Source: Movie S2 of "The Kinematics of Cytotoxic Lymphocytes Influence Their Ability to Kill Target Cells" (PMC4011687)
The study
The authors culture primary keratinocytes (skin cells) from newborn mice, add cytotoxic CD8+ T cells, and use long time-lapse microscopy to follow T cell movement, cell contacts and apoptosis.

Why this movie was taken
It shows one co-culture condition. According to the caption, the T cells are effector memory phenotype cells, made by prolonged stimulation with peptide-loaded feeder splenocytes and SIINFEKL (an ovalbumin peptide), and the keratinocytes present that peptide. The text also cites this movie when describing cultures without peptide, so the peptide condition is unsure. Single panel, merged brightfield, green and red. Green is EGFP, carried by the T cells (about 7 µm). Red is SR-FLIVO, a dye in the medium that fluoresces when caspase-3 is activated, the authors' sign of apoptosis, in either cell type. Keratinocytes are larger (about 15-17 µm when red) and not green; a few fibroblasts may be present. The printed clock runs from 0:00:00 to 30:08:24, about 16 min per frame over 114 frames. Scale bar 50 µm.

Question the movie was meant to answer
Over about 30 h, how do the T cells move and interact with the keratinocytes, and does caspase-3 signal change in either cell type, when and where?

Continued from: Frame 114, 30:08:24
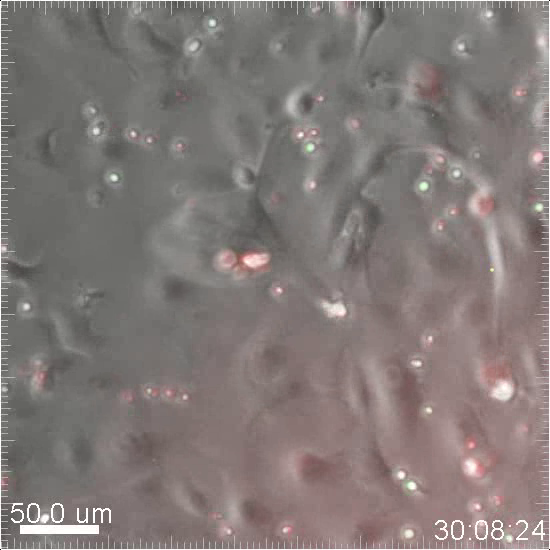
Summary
EGFP-positive effector memory CD8+ T cells search among keratinocytes, ready to kill a cell whose MHC class I–peptide they recognise; FLIVO reports any resulting caspase-3 activation. Here they mostly patrolled. Movement was slow and intermittent, about 0.4 µm/min on average, with bursts above 1 µm/min. The best-followed T cell stayed with one target for about 3.7 h, left by 4:00, returned by 6:08 and circled it for about nine and a half hours, was away at 16:00, and returned from 17:36 until about 19:00. They met briefly at 20:32, then parted. Its partner kept crawling and reshaping, without clear FLIVO signal of its own before they parted.

Large FLIVO-positive cells were present from the start and their number changed little, apart from the curved cell's end, positive from 25:04, and one rounded cell that brightened from about 22:40 with no T cell attached. T cell-sized FLIVO-positive bodies rose from roughly 8 at 0:00 to about 13 at 6:40, 18 at 16:32 and 25 or more at 30:08, while EGFP-bright cells roughly halved. Underlying cells also divided, most clearly at 17:36 to 17:52, so rounding is not death.

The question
Partly answered. T cells crawl, pause, revisit and leave keratinocytes, and most contacts bring no visible caspase activation. Keratinocyte caspase-3 changes little; the best candidate kill is the curved cell, whose rounded end activates in place at 25:04 to 25:36 after a T cell came against it at about 24:16. T cells gain FLIVO more often: six lost EGFP and became positive, at about 5:36 to 6:56, 13:52 to 14:08 (the least secure), 18:08 to 18:56, 22:56 to 23:44, 24:48 to 25:20 and 28:16 to 29:36, none while attached to a dying target. T cell death is therefore commoner here than keratinocyte killing, though field traffic and dye accumulation could contribute to the counts. In the study's movie of keratinocytes without T cells, small FLIVO-positive spots stayed far fewer, which supports a T cell origin. In the same group's later co-cultures with HPV E7-expressing keratinocytes, perforin-competent T cells killed after about 13 h of attachment on average (PMC5814191), so long contact before death is expected and mobile contact of many hours does not exclude recognition. With the peptide condition unknown, the movie cannot show whether recognition occurred.

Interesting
1. T cells die more than their targets. Cytokine shortage, activation-induced death, or T cells presenting peptide to each other could explain it. I am fairly sure of the deaths, unsure of the cause. Test with a permanent T cell label, T cells cultured alone, added IL-2 or IL-15, and Fas blockade or perforin-deficient T cells.

2. One T cell circled a single keratinocyte for hours without evident killing. This could be integrin adhesion or weak, mobile recognition. The behaviour is clear; the mechanism is a guess. Test with LFA-1/ICAM-1 blockade, matched peptide and no-peptide cultures, and calcium imaging at shorter intervals.

3. Living cells seem to carry, and perhaps engulf, dying ones: FLIVO-positive bodies travel with spread cells, and one came to lie within the former partner's outline at 26:08. I am fairly confident of carrying, not of engulfment, since overlap or the cell's own caspase activity could look the same. Test with confocal imaging, a pH-sensitive debris label and phosphatidylserine blockade.

